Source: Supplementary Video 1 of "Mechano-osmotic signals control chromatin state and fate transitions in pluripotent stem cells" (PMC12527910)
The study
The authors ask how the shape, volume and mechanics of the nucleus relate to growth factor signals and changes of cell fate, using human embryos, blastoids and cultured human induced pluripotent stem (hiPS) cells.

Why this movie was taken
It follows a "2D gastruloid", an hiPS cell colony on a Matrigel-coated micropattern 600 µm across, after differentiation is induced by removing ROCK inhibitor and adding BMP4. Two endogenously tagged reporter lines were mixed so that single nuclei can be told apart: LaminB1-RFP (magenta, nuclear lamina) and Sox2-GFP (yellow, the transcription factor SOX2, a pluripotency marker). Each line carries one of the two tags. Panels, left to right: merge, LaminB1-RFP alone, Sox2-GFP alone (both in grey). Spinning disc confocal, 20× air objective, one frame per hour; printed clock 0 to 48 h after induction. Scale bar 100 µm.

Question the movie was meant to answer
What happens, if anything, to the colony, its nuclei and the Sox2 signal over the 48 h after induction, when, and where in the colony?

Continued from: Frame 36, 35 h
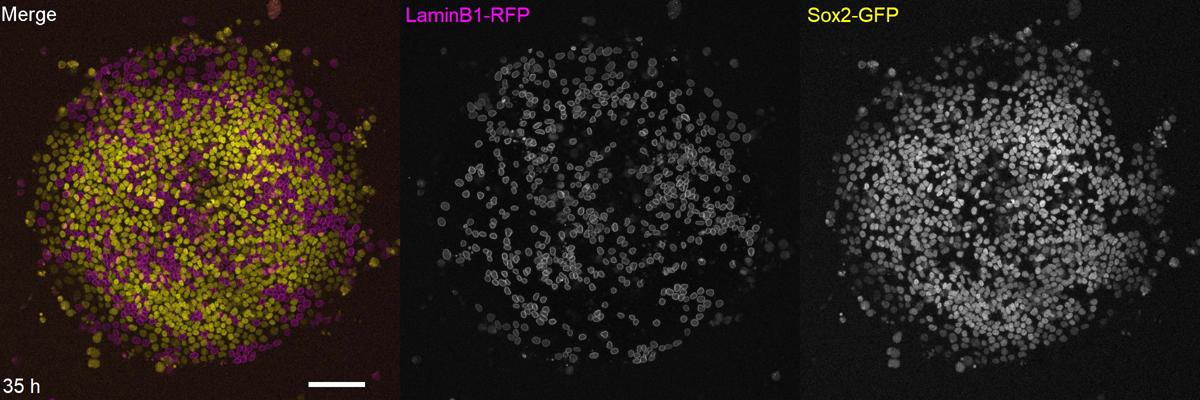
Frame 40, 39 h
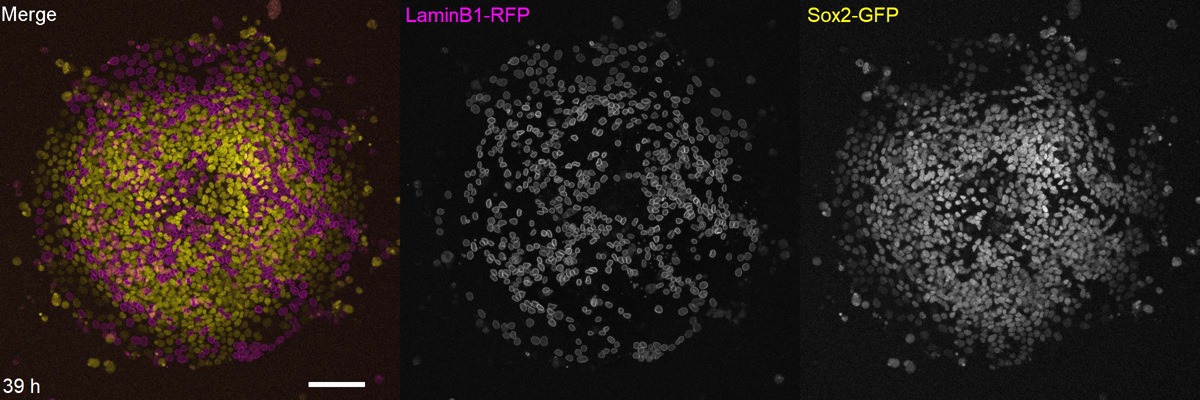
The colony's SOX2-high domain is shrinking toward the centre, while rim cells fade further and spread over a wider zone. The boundary retreats gradually, by roughly 15–35 µm on nearly all sides, at the right and lower-right flanks at least as much as at the top, where it already lay furthest in. LaminB1-line cells still hold the outer margin with well-spaced nuclei, so this is not colony shrinkage.

Two processes probably act together. Rim cells lose SOX2, probably as repression outpaces replacement of the protein, while interior cells crowd inward: just inside the upper rim, nuclei of both lines form a denser band of small nuclei, many elongated along the border, as if compressed radially or stretched around the core. LaminB1 outlines now enclose about 50–60 µm² in the interior against about 80 at the rim. They also brighten in the interior but not at the rim, perhaps because the lamina is concentrated, or seen more edge-on, in compact nuclei.

SOX2 is now graded within the interior, brightest in a compact crescent beside the centre. Compact nuclei could concentrate the protein, and stacking could add signal, so this need not mean increased expression. Beside it, several cells show metaphase plates at 38 h, so division still adds to crowding. The central dark patch still contains SOX2-positive nuclei, which again argues against a second zone of loss.

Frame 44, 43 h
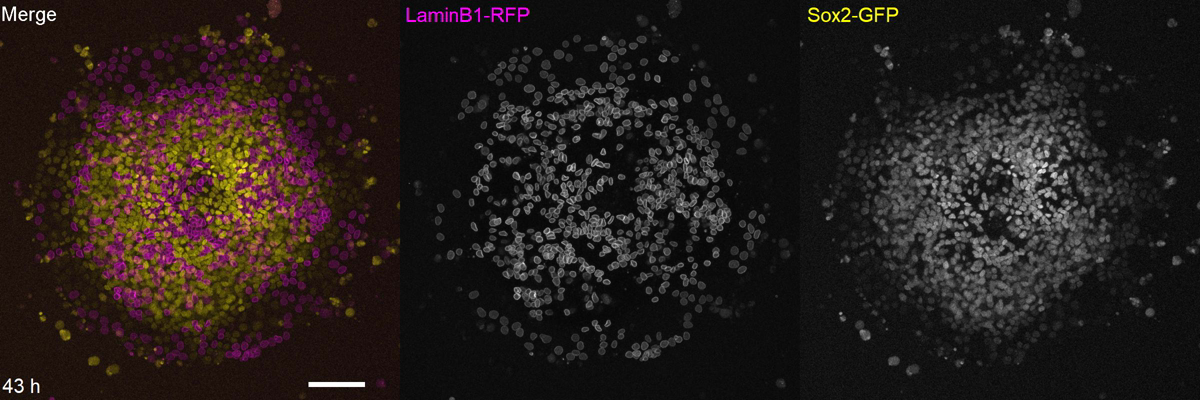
The colony's SOX2-high cells are drawing into a smaller, denser core, while a broad rim of SOX2-dim, well-spaced nuclei now surrounds them on nearly all sides. The boundary retreats by roughly 20–40 µm all round, most along the lower and right flanks, which had lagged behind the upper side; a dim wedge of SOX2-positive cells still reaches toward the upper-right margin. LaminB1-line cells hold the outer margin, and a sparsely populated zone widens between them and the core at the lower side.

LaminB1 nuclei in the core, which report shape independently of SOX2 level, also crowd, overlap and become small or elongated, especially beside the central dark patch. LaminB1 nuclei thin out just outside the core while their density inside stays high. This supports inward movement in addition to SOX2 loss, with rim cells probably spreading into the space left behind.

SOX2 also falls within the outer core, by about a quarter since 39 h, leaving the brightest nuclei around the centre. Many reporter nuclei there look blurred, so stacking out of focus contributes, but LaminB1 nuclei in the same zone neither dim nor lose their sharp outlines. Depth alone therefore explains the fall poorly, and some real SOX2 decline in the outer core is likely, though bleaching of GFP alone cannot be excluded.

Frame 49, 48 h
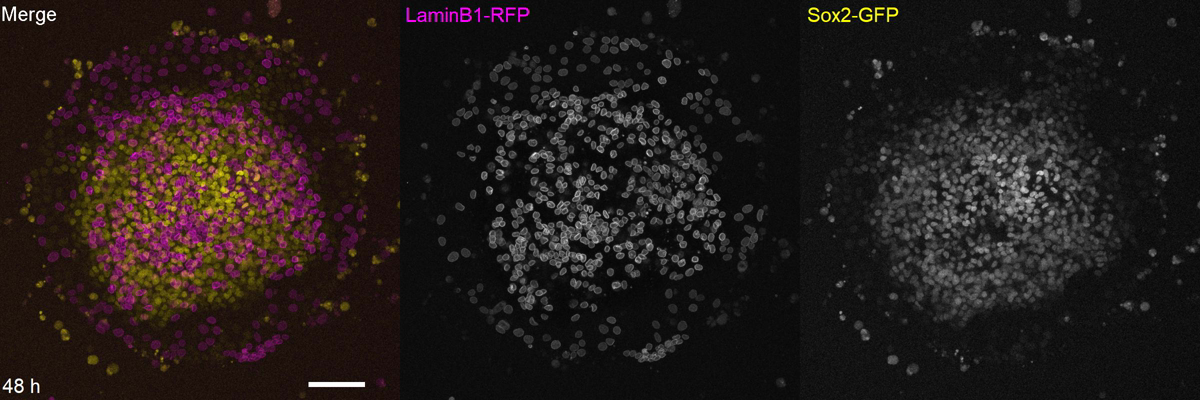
The colony ends the 48 h as a compact SOX2-positive core, roughly 350–400 µm across, inside a sparse rim of SOX2-dim nuclei, and the boundary between them is now abrupt. It advances mainly along the lower side, by about 30–45 µm, and at the upper right, by about 25–35 µm, where the dim wedge fades almost completely; at the top it hardly moves. The lower-right flank becomes a clean edge. LaminB1-line nuclei keep the outer margin in place, so the core condenses within an unchanged outline. Tension or adhesion differences between the two populations could sharpen such a border, alongside continued SOX2 loss, but neither is measured here.

Nuclei of both lines nearly fill the central dark patch, which supports a packing gap or out-of-focus fold rather than a second zone of SOX2 loss. LaminB1 nuclei there, elongated around the gap earlier, look rounder as it closes. SOX2 stays brightest beside the centre but fades even in the core, where LaminB1 does not, although uneven depth still limits comparison.

Nuclear size and SOX2 thus separate along the same radius, but this correlation does not show which drives which.

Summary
The colony is a sheet of pluripotent cells whose contractility returns when ROCK inhibitor is removed, while BMP4 starts differentiation. It first loses about 45% of its footprint, from about 565 to 420 µm mean diameter, with its minimum near 8 h, probably through actomyosin tension. It then re-spreads and fills its island by 24 h, with divisions adding cells throughout. SOX2 stays high and even through the contraction and most of the re-spreading. From about 19–20 h rim cells begin to lose SOX2 relative to the interior, while LaminB1 there does not fall equally; the ring is faint but complete at 24 h and obvious by 30 h, when the rim has about half the interior level. In other gastruloids the BMP response is confined to the edge by about 12 h (PMC6398983), which probably explains this position. Over the same day interior nuclei become smaller while rim nuclei roughly keep their size. The boundary then moves inward at about 3–5 µm per hour, reaching furthest in at the upper side first and catching up at the lower and right flanks later. By 48 h a crowded SOX2-positive core of small nuclei lies inside a sparse rim of larger ones. LaminB1-line cells hold the outer margin, so the core condenses without the colony shrinking, probably by inward movement and continued SOX2 loss.

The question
The movie answers this partly. When and where are clear for SOX2: it is essentially uniform at 0, 6 and 15 h, slightly low at the rim from about 20 h, dim in an uneven ring at 24–30 h, and kept mainly in the core at 48 h. The colony contracts, re-spreads and finally separates into a dense core and a sparse rim. Clearly outlined LaminB1 nuclei shrink in the interior from roughly 100 µm² in the first hours to about 80–95 at 24 h and 50–65 at 30–39 h, but stay near 80–90 at the rim from 24 h, so the contrast comes mainly from interior shrinkage rather than rim enlargement. A single optical view, however, cannot separate nuclear volume from flattening, height or stacking. SOX2 also falls in the outer core while LaminB1 there does not, so some real decline is likely, although depth and bleaching of GFP remain possible contributors. Nuclear change and SOX2 loss coincide, but the movie does not show which causes the other, or which fate rim cells adopt.

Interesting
The colony contracts and begins to re-spread before SOX2 changes. Early tension may influence how cells later respond to BMP4, or may only reflect ROCK inhibitor withdrawal. The movement is certain, any link to fate is a guess. Withdrawing the inhibitor without BMP4, or restoring it for the first 8 h, would test this.

Some small GFP-bright cells persist just outside the island at 48 h, beside SOX2-dim rim cells. They may lack the neighbours or spreading needed to lose SOX2, or may be dying or autofluorescent. I am unsure which. A viability dye, SOX2 and phospho-SMAD1 staining, and unlabelled controls would distinguish these.

The core–rim border becomes abrupt while LaminB1 nuclei also crowd inside it, suggesting that cells sort or segregate as well as switch off SOX2. I am moderately confident of inward movement, less so of sorting. Single-cell tracking with a constitutive nuclear marker in three dimensions, combined with E-cadherin or myosin perturbation, would test it.

